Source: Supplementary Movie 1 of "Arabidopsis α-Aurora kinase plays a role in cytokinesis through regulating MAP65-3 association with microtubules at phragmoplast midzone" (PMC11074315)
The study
The authors ask whether α-Aurora, a kinase known for its role at the mitotic spindle, also has a role in plant cytokinesis. They film dividing cells in Arabidopsis thaliana roots, comparing wild-type plants with the aur1 aur2 double mutant, in which α-Aurora function is reduced. In plant cytokinesis a microtubule-based structure, the phragmoplast, builds the new cell plate between the daughter cells.

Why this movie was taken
It is the wild-type reference for the mutant movie. Root meristematic cells of a 5-day-old seedling express GFP-TUB6, a tubulin fusion that marks microtubules (shown in grey; the only channel). Single panel, live confocal imaging with a 100x oil objective; the paper says such recordings run from late telophase to the end of cytokinesis. The dividing cell is near the centre, with neighbouring cells around it. Printed clock 00:00 to 21:20, read as min:s; 65 frames, so about 20 s apart. No scale bar is visible in the frames.

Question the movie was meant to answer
In a wild-type cell, how do the shape, size, orientation and position of the microtubule array change during cytokinesis, and over what time?

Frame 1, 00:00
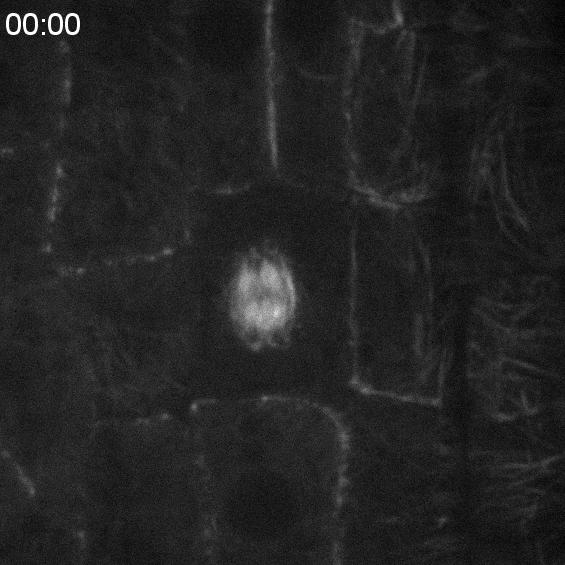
Cells of the root meristem divide inside rigid walls, so they must build each new wall from within. After the spindle separates the chromosomes, its microtubules are reorganised into the phragmoplast, two opposed sets that guide Golgi-derived vesicles to the midplane, where they fuse into a cell plate. In other plant cells, microtubules are lost behind the growing plate and assembled at its rim, so a compact disc becomes a ring that expands to the parental wall (PMC7866812, PMC12804373). The study asks whether α-Aurora contributes to this step, and this wild-type cell sets the normal geometry and timing.

The cell has committed nearly all its visible tubulin to one bipolar array. GFP-TUB6 marks two dense sets of bundles running along the cell's long axis, with a dimmer zone between them that some fibres bridge at one side. Beyond the dense bundles, most clearly at one end, lie dark pockets and then frayed tufts. The pockets probably hold separated chromosomes, so this looks more like the interzone of late anaphase or early telophase than a metaphase spindle, although unlabelled chromosomes leave the stage uncertain. The array is nearly central and spans about two-fifths of the cell's width, and its axis predicts a transverse plate. The dividing cell's cytoplasm is almost free of microtubules, whereas non-dividing neighbours retain cortical ones.

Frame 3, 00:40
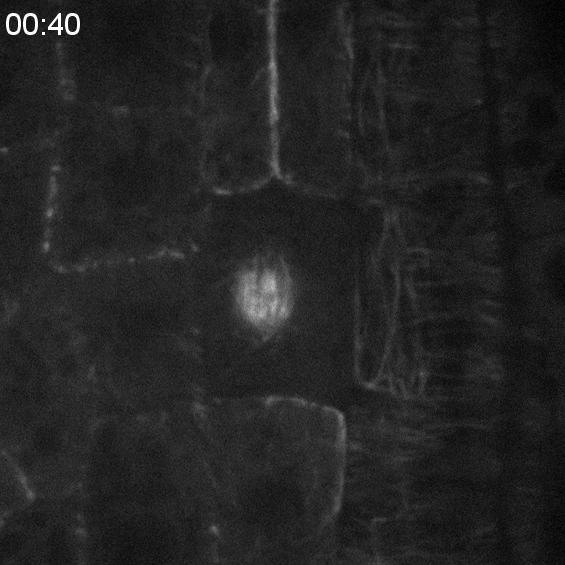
The dividing cell keeps its microtubules in one compact bipolar array, with no outward expansion yet. GFP-TUB6 bundles now run more continuously from one half to the other: the dim zone across the middle fills in by 00:20 and is nearly gone at 00:40. The array also looks about a fifth shorter and slightly narrower, and one end tapers, while its axis and central position hold.

The dim zone probably fills in because the section has moved. Neighbouring cells change from outlines to transverse cortical arrays, and an off-centre slice through the bundles would hide a midplane gap and shrink the array in both directions. Interzonal microtubules growing into the midplane could add to the effect, but these frames cannot separate the two. The compact shape still fits a stage before true phragmoplast expansion. The cytoplasm stays nearly free of microtubules, so tubulin polymer remains concentrated in the division apparatus.

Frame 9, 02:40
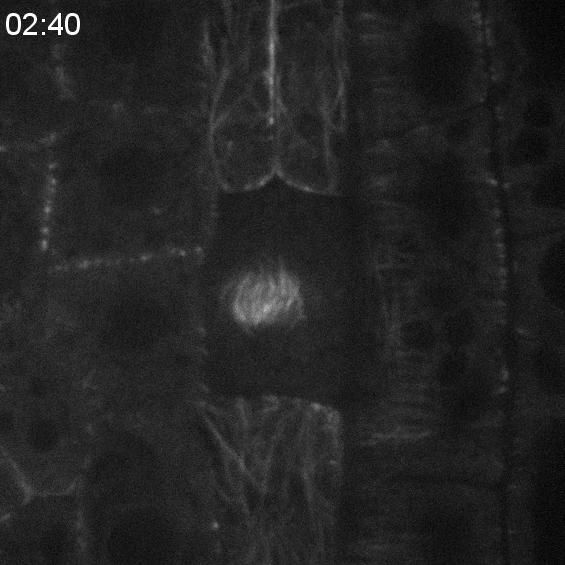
The dividing cell is turning its compact array into a young phragmoplast: the bundles shorten along the division axis while the array broadens toward the side walls. GFP-TUB6 fills a rounded barrel by 01:20, already slightly wider than long. By 02:40 it has lost about a third of its starting length, spans about half the cell's width and has shed most of its polar tufts. The widening already shows at 01:20 to 01:40, when neighbours look much as they did at 00:40, so it is probably real.

A dim midplane line splits the barrel at 01:20 to 02:00, fitting two opposed sets of microtubules that meet where the plate will form, although the plate is unlabelled. It blurs at 02:20 to 02:40, when the neighbours' cortical arrays come into view, so its loss is probably a change of section, and the same shift could mimic the oblique lean of the bundles in those frames. In other plant cells, severing by katanin trims phragmoplast microtubules at their polar ends (PMC7866812), while vesicle delivery concentrates at the midplane; something similar probably shortens the array here.

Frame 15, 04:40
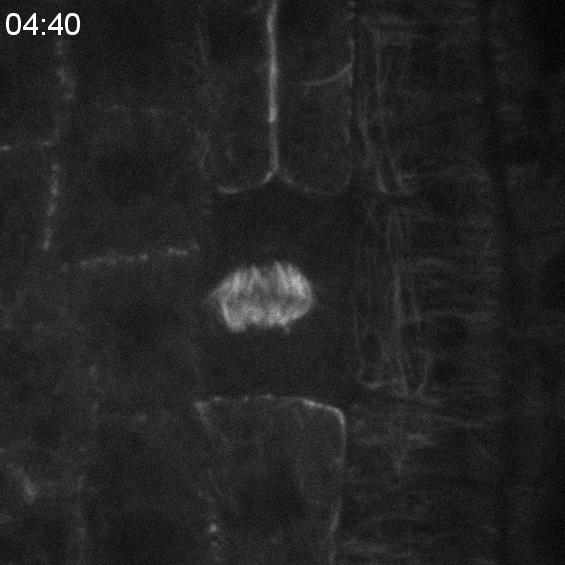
The young phragmoplast is now expanding toward the side walls while keeping its length along the division axis. GFP-TUB6 bundles spread from about half to two-thirds of the cell's width, mostly by 03:40 to 04:00, then nearly level off. The array is still wide at 04:20, when the neighbours briefly look as they did near 03:00, so the growth is real, though a focal shift may exaggerate the step at 03:40. A faint fringe at 03:00 to 03:20 is replaced by dense bundles, which fits new microtubules being added at the rim.

The rim bundles now converge into a blunt point at the midplane, nearer one side wall than the other. The polar faces have become broad, ragged brushes, probably lying against the reforming nuclei. The oblique lean has largely gone, even at 04:20, so it may have been a passing reorientation. The centre remains filled with microtubules, so this is still a disc, with no clear loss behind the presumed plate.

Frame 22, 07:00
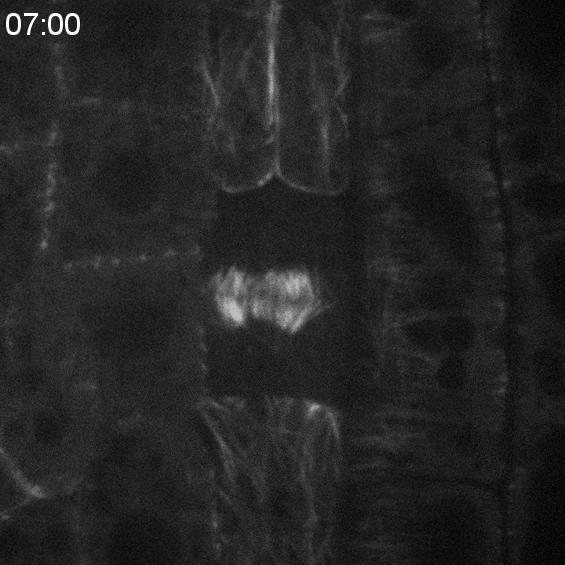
The phragmoplast is beginning to change from a solid disc toward a ring, adding microtubules at its rim while its interior thins. GFP-TUB6 bundles now reach about three-quarters of the cell's width, most of it gained before 06:20, and the array is slightly shorter along the division axis. One edge lies almost at a side wall. At the other, farther from its wall, oblique bundles appear beyond the dense body from 06:20 and converge at the midplane, so this lagging edge is probably nucleating new microtubules along existing ones.

The thin dim line seen earlier across the young barrel is sharp again from about 05:00 and now runs across most of the array, fitting two opposed sets of microtubules with a plate assembling between them, though the plate is unlabelled. By 06:40 to 07:00 a cleft divides the array off-centre, and the interior is dimmer than the flanks. Focus shifts again here, but at 06:00 the neighbours' cortical arrays were in view without a clear cleft, so some local depolymerisation is likely. Many interior bundles remain, so clearing is only partial.

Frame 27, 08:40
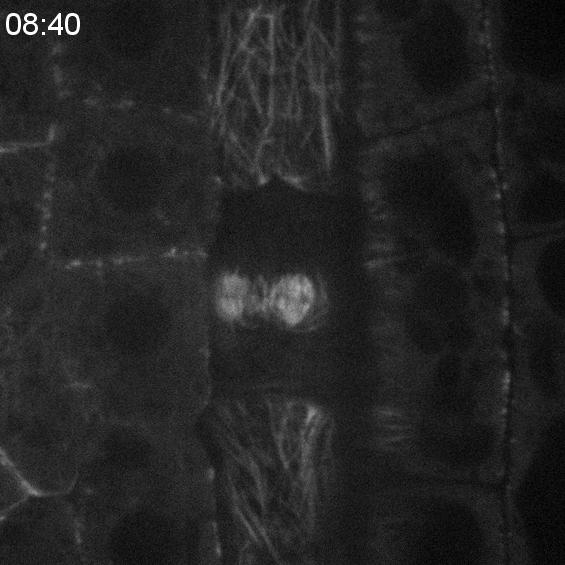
The phragmoplast is now clearing its interior, moving well along from disc to ring while its outer reach barely changes. In this optical section GFP-TUB6 separates into two dense lobes, the cut sides of the presumed ring, joined by thin, sparse fibres: the cleft seen at 07:00 widens by 07:20 and becomes a broad gap by 08:20. At 08:00 the neighbours look much as they did at 07:00, yet the gap is wider, so microtubule loss is real, although focal drift may exaggerate the dimming at 08:40.

Interior microtubules probably depolymerise where the plate has matured, freeing tubulin for the rim; neither the plate nor subunit flow is visible here. The remaining fibres show that clearing is incomplete. One lobe stays close to its side wall, while faint, curved bundles still flank the other, larger lobe, which has a clear distance left to cover. Clearing and net expansion thus need not advance at the same pace, and lateral growth has paused or is hidden by the shifting section.

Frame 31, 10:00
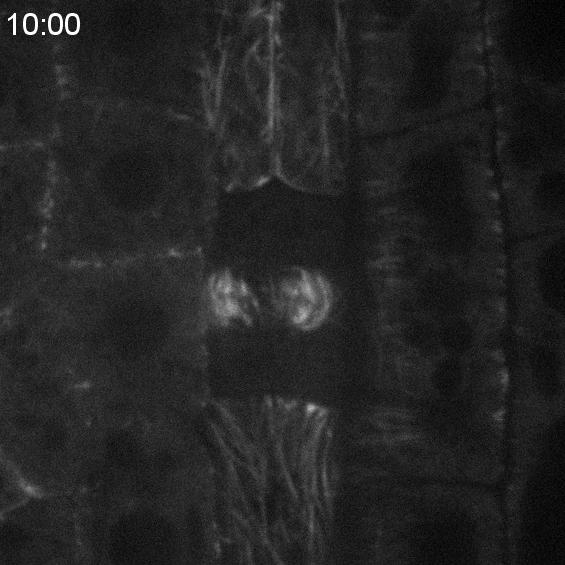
The phragmoplast has nearly finished clearing its core, and its rim has started to advance again, so the optical section now cuts a ring whose two sides are almost separate. Bridging GFP-TUB6 fibres thin to a few slanting strands by 09:00 to 09:20, and only wisps remain in the gap by 09:40. The early lobe also dims at 09:40, but it recovers at 10:00 as the section shifts, whereas the core keeps losing signal. Core loss is therefore real depolymerisation. It probably marks the region where the plate no longer needs microtubule-guided vesicle delivery, though the plate itself is unlabelled.

One lobe now reaches its side wall, and its inner bundles slant, perhaps as remnants being dismantled. The larger lobe opens into separate bundles that bow outward along its leading side, where the faint fringe lay earlier; this fits growth of new microtubules at the rim. The step at 10:00 coincides with a focal shift. Even so, the side wall lies where it did at 07:00, and the array now spans nearly a fifth of the cell's width more than it did then, so expansion has resumed on both sides. The larger lobe has yet to reach its wall.

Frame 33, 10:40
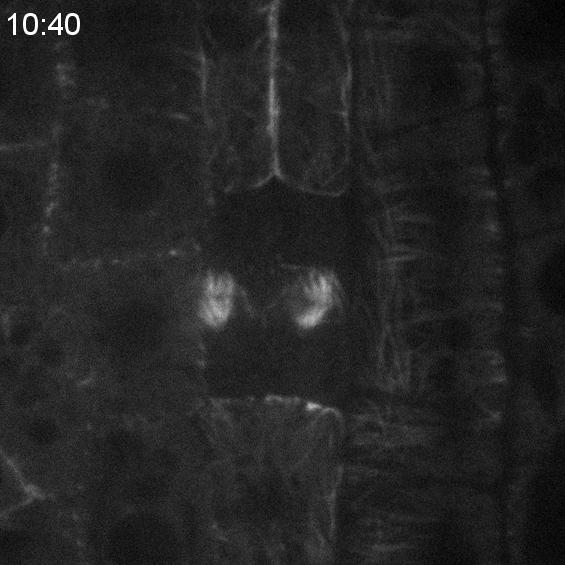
The phragmoplast has become a clear ring in section, with its microtubules concentrated in two compact lobes beside the side walls. Between 10:00 and 10:20 the larger lobe loses much of its inner side while its outer edge barely moves, which fits depolymerisation at the trailing edge. By 10:40 both lobes are narrower and the gap is much wider, crossed only by faint curved fibres that are probably remnants of the disc.

The last step is less certain. The neighbour below changes from a cortical array to an outline, and its side edge shifts outward about as far as the larger lobe does, so a section nearer mid-cell would widen ring and gap without growth. The larger lobe now comes close to its wall, with faint oblique fibres on its leading side, probably where new microtubules form. Its two halves lean differently, but this too could reflect the new section.

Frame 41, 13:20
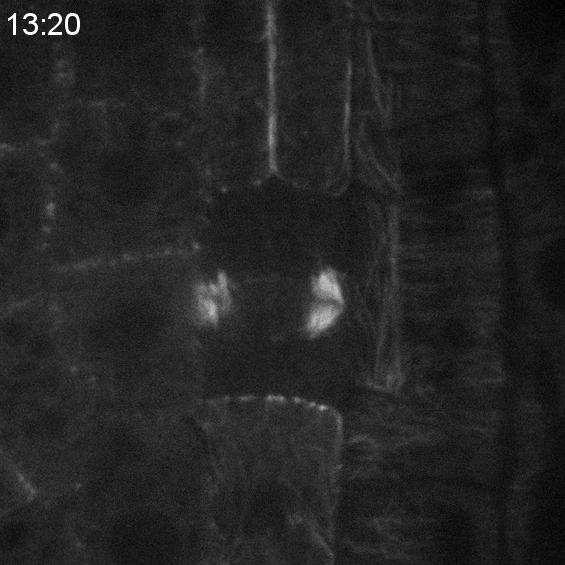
The phragmoplast ring now has two unlike sides: the lobe that reached its wall first is frayed and weaker, while the other is a dense, ordered array. The early lobe holds compact until about 12:00, then its GFP-TUB6 loses about a quarter of its signal by 12:40 and separates into individual bundles, with its two halves offset. It keeps its width and brightens partly again by 13:20. This fits uneven turnover of single bundles better than steady dismantling, although focal drift, visible in the neighbours, could contribute.

The larger lobe sharpens into an arrowhead whose halves converge at the wall-facing tip, with a dark midplane line between them. This fits opposed microtubules flanking the unlabelled plate, aimed at where it should meet the wall. Its trailing bundles and the fibres crossing the gap disappear mostly by 12:00, clearing the core, while its tip creeps outward and by 13:20 lies about level with the side wall of the cell below. The new wall thus probably meets one side before the other. The convergent shape persists despite the drift, so the different lean of the two halves noted at 10:40 was probably real.

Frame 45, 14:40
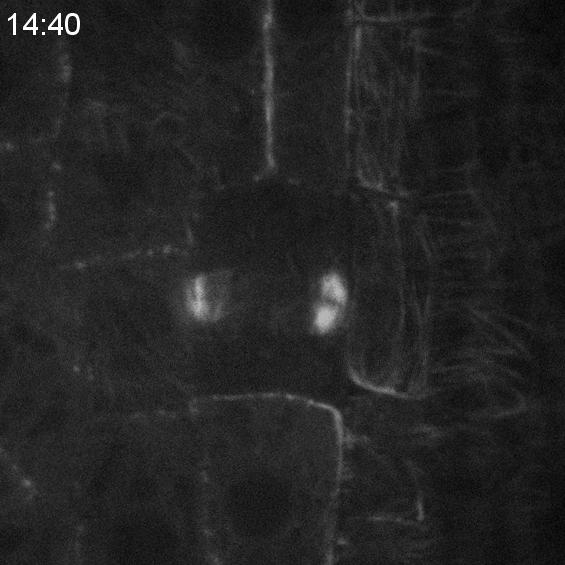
Both sides of the phragmoplast now lie at or very near the parental wall. The early lobe regains a compact outline by 14:00, while the neighbours still look much as they did at 13:20. By 14:20 it splits into a strong outer bundle and a weaker inner one, and at 14:40 the inner part is only a dim haze while the outer bundle is bright at the wall. Depolymerisation at the trailing edge could do this, but the neighbours change from cortical arrays to outlines at the same time and the dividing cell looks wider. A deeper section, in which the wall and the lobe against it both lie farther out, explains most of the lobe's outward shift and possibly the haze behind it.

The other lobe loses its arrowhead shape: its tip flattens and its halves become two blunt blocks, still separated by the dark midplane. Its outer edge nearly touches the adjoining cell's outline, so its expansion has probably run out of room, and microtubules are probably held where the plate is about to join the wall.

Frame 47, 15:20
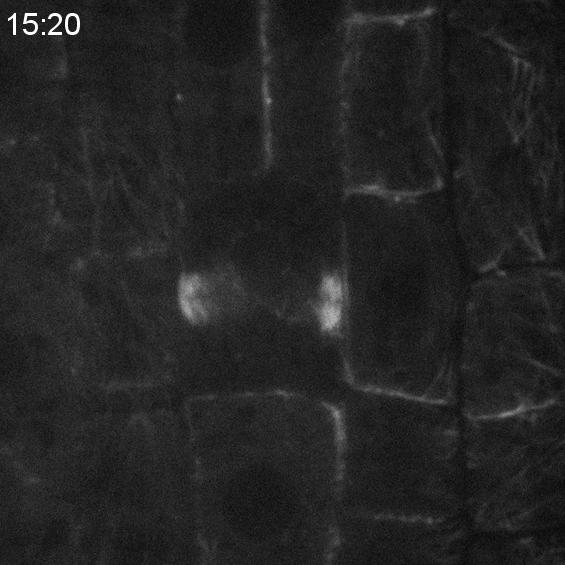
The phragmoplast is now pressed against both side walls, and its two sides look more alike than before. The later lobe straightens as its two halves, still split by the dark midplane, line up along the wall and lose some of their inner width. The early lobe is again a broad, dense block with a faint midplane notch. With little room left to expand, both sides probably keep microtubules to guide the last vesicles to where the unlabelled plate meets the wall.

The haze inside the early lobe persists and reaches further inward, and a thin, bent strand crosses the gap at 15:00 and, more faintly, at 15:20. These could be leftover fibres or part of the ring that lies at this depth, which would mean the core is less cleared here than in the earlier section. Neighbours change strongly from cortical arrays to outlines and the dividing cell looks wider, so the section has moved to a new depth, and the lobes' new shapes and positions partly reflect that.

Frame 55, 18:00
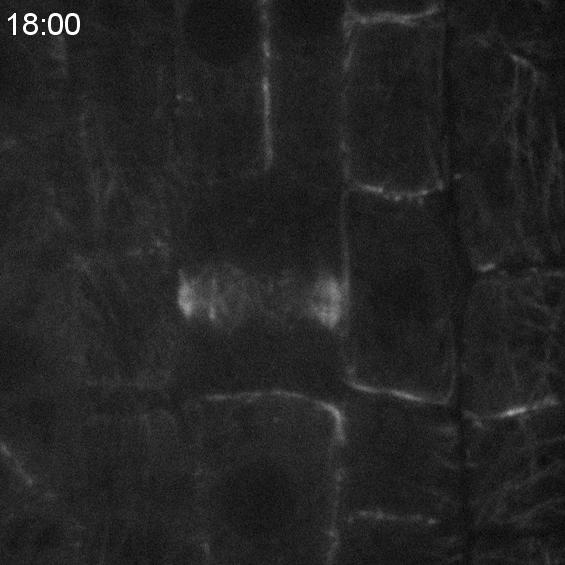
The phragmoplast has stopped widening in this section and is beginning to weaken at both side walls, while a faint band of microtubules lies across the core. The outer edges hold against the walls. The early lobe first broadens inward to 16:20, merging with the haze behind it, then shrinks to a narrow strip at its wall. The later lobe stays dense and split by the midplane until about 17:40, then dims and softens. Both have lost some brightness by 17:00, when neighbours again look much as they did at 15:20, and more by 18:00. This fits the start of disassembly once the unlabelled plate reaches the side walls.

The GFP-TUB6 haze strengthens to 16:20, weakens by 17:20 and nearly joins the lobes at 18:00, with some fine, lengthwise fibres. Its confinement to the height of the lobes argues against freed tubulin, which would diffuse through the cytoplasm. The neighbours show a small excursion in depth with the same timing, so the haze is probably another arc of the ring, nearer the front or back wall, and the early lobe's broadening is probably part of it. The late rise toward 18:00 comes with less focal change, so some regrowth is possible.

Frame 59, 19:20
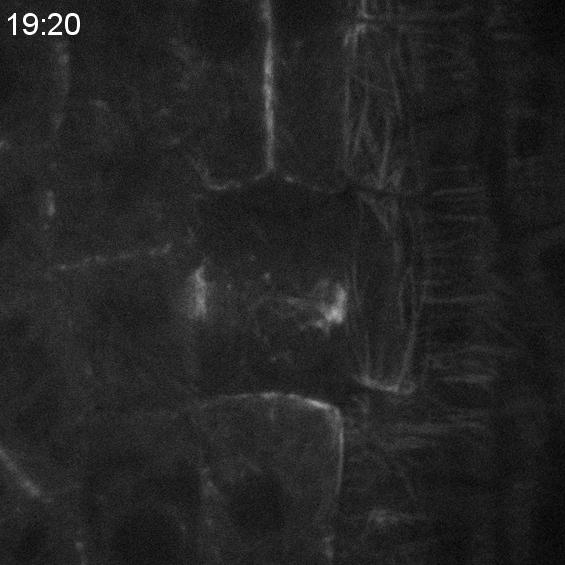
The phragmoplast is losing its orderly two-sided structure, which fits late disassembly, though microtubules persist at both side walls. The GFP-TUB6 band across the core fades unevenly: beside the early lobe it falls by more than half by 19:20, while in the middle a faint band with fibres remains. The lobe beside the early-contacted wall blurs, then ends as a thin strip, while the opposite lobe becomes irregular, with no clear midplane line.

Curved fibres reach from that second lobe into the core from 18:40, most clearly at 19:00 to 19:20, running across rather than along the division axis. They could be phragmoplast remnants, a grazed part of the ring or new cytoplasmic microtubules, since daughter cells in other plant tissues rebuild interphase arrays after cytokinesis.

Neighbours switch from outlines to cortical arrays, strongly after 18:40, and the dividing cell looks narrower, so the section is moving. Part of the band may therefore have left the section rather than depolymerised, and the lobes' apparent inward shift is probably not contraction. The unlabelled plate's completion remains unproven.

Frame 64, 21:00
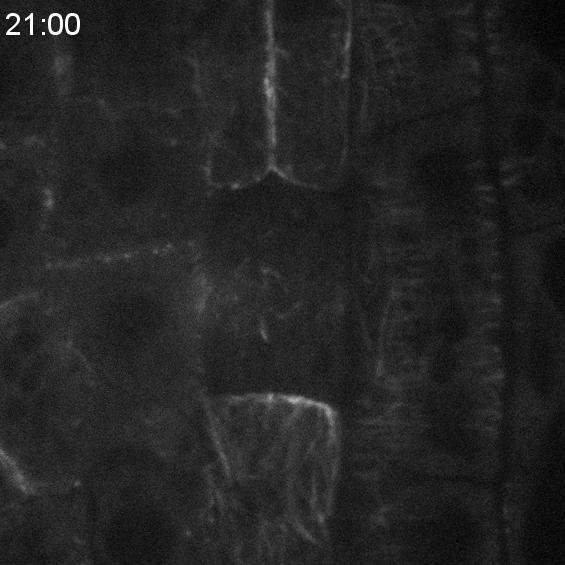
The phragmoplast is now being dismantled, and the side that reached its wall last goes first, though the plate is unlabelled. GFP-TUB6 in the later-contacting lobe thins into a ragged strip by 20:00, losing over a third of its peak while neighbours barely change, so this loss is probably real. The early-contacting lobe narrows but holds its brightness to 20:20, then fades. By 21:00 the later lobe is gone and the early one is a faint smear. Neighbours shift sharply after 20:20, but they come to look most like their state at about 14:00, when both lobes were dense, so a change of section alone cannot explain the final loss.

The curved fibres beside the later lobe fade by 20:00, while short fibres remain across the middle and dwindle by 20:40; they could be remnants or transient new microtubules. The cell below now shows its cortical array, while the dividing cell has only scattered short fibres, including a small rod that brightens from 20:20. These may be leftovers or the first cytoplasmic or cortical microtubules of the daughters. The starting array has thus progressed to near-complete disassembly within about 21 minutes.

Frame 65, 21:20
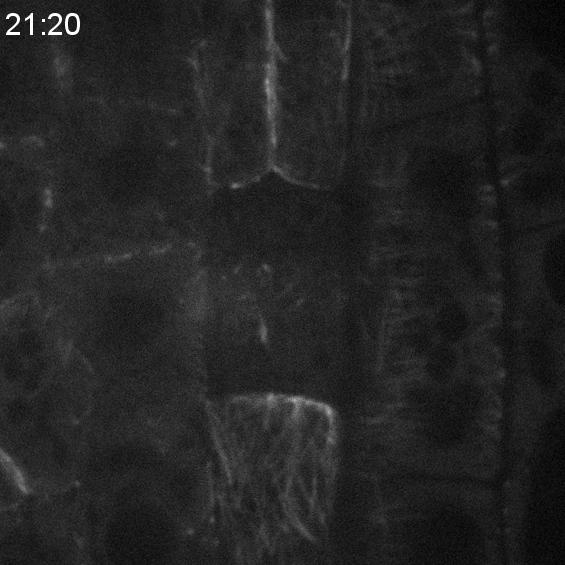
The dividing cell ends the recording with no ordered phragmoplast in view, and its daughters have not visibly rebuilt an interphase array. The smear beside the early-contacted wall is now a diffuse haze, and most of the fibres seen in the core at 21:00 have broken up into dots and short pieces. One short rod persists, more upright and brighter than before, with a thin fibre trailing from it. It could be a leftover bundle, an early cortical microtubule, or a bundle coming into focus.

The cell below shows its lengthwise and oblique cortical fibres more clearly, so the section is still moving toward the cortex. The neighbours nevertheless look most like those at about 10:40 to 14:00, when two dense lobes were present, so the loss of the phragmoplast is largely real. If the section grazes both cells at similar depth, the contrast suggests the daughters' cortex is still nearly bare.

For the wild-type reference, the array broadened to about three-quarters of the cell by 07:00, cleared its core by about 10:40 while expanding again, met one side wall at about 10:00 and the other by about 13:20 to 15:00, and weakened from about 17:00. Plate completion is inferred.

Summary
The dividing root cell builds its new wall from inside, using opposed microtubules that guide vesicles to a growing plate, and this phragmoplast is reshaped as the plate spreads. At 00:00 GFP-TUB6 marks a compact bipolar array, probably in late anaphase or early telophase. By 01:20 it is a barrel slightly wider than long, with a dim midplane line. It then widens to about three-quarters of the cell by 07:00, probably by adding microtubules at its rim, and pauses. Its core clears between about 07:00 and 10:40, while the rim advances again from about 08:40, leaving two lobes, the cut sides of a presumed ring. One lobe reaches its wall at about 10:00; the other lies level with its wall by about 13:20 and is pressed flat against it by about 15:00. Both weaken from about 17:00, the later-contacting lobe disappears first, and no ordered array remains in view at 21:20. Cortical microtubules have not clearly returned. Neighbours at the end look most like those at 10:40 to 14:00, when both lobes were dense, which supports real disassembly. The plate, vesicles and chromosomes are unlabelled, so plate growth and completion are inferred.

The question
The movie answers this partly: clearly for the sequence, less so for exact sizes and times. The array changes from a compact bipolar form (00:00) to barrel (01:20), broad disc (07:00) and two-lobed ring section (10:40), then meets both walls (about 15:00) and disassembles (about 17:00 to 21:20). Its width grows from about two-fifths of the cell to nearly all of it, in two phases with a pause near 06:20 to 08:20. Its length falls by about a third by 02:40 and then changes little until late. It stays transverse and near mid-cell; a lean at 02:20 to 02:40 is brief and may come from focus. Repeated focal shifts, one section, one cell and no scale bar limit measurement. Alone, it says nothing about α-Aurora's role; in the companion aur1 aur2 movie one lobe is still present at 34:40, but that is one cell against one.

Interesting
1. The ring meets one side wall about three to five minutes before the other. This could reflect an off-centre start or polarised expansion. I am fairly sure of the order, less of the delay. Uneven arrival also appears in the companion mutant movie, so it is not special to this cell. Volumetric imaging with plate and plasma-membrane markers in many cells would test it.

2. The lagging edge repeatedly forms an arrowhead converging on the midplane (04:40, 07:00, 13:20). It could mean nucleation on existing microtubules, or guidance toward the division site: in moss, peripheral microtubules at the phragmoplast edge are drawn into the midzone with the help of actin, and myosin VIII sits at their ends (PMC4171706). Arrowhead phragmoplasts are also described in Arabidopsis katanin mutants (PMC5443160). The shape is reliable, the mechanism a guess. Imaging γ-tubulin or augmin, EB1, actin and a division-site marker such as POK1 would separate these.

3. A faint band crosses the cleared core from 15:40 to 18:00, in a section where neighbours appear as outlines. Beside the early lobe it strengthens and weakens with a small focal excursion, so I favour another arc of the ring with moderate confidence, which would mean clearing differs with depth. Regrowth where the plate is unfinished could explain its late rise toward 18:00. Fast z-stacks would show the ring's shape, and photobleaching the band would test for new polymer.

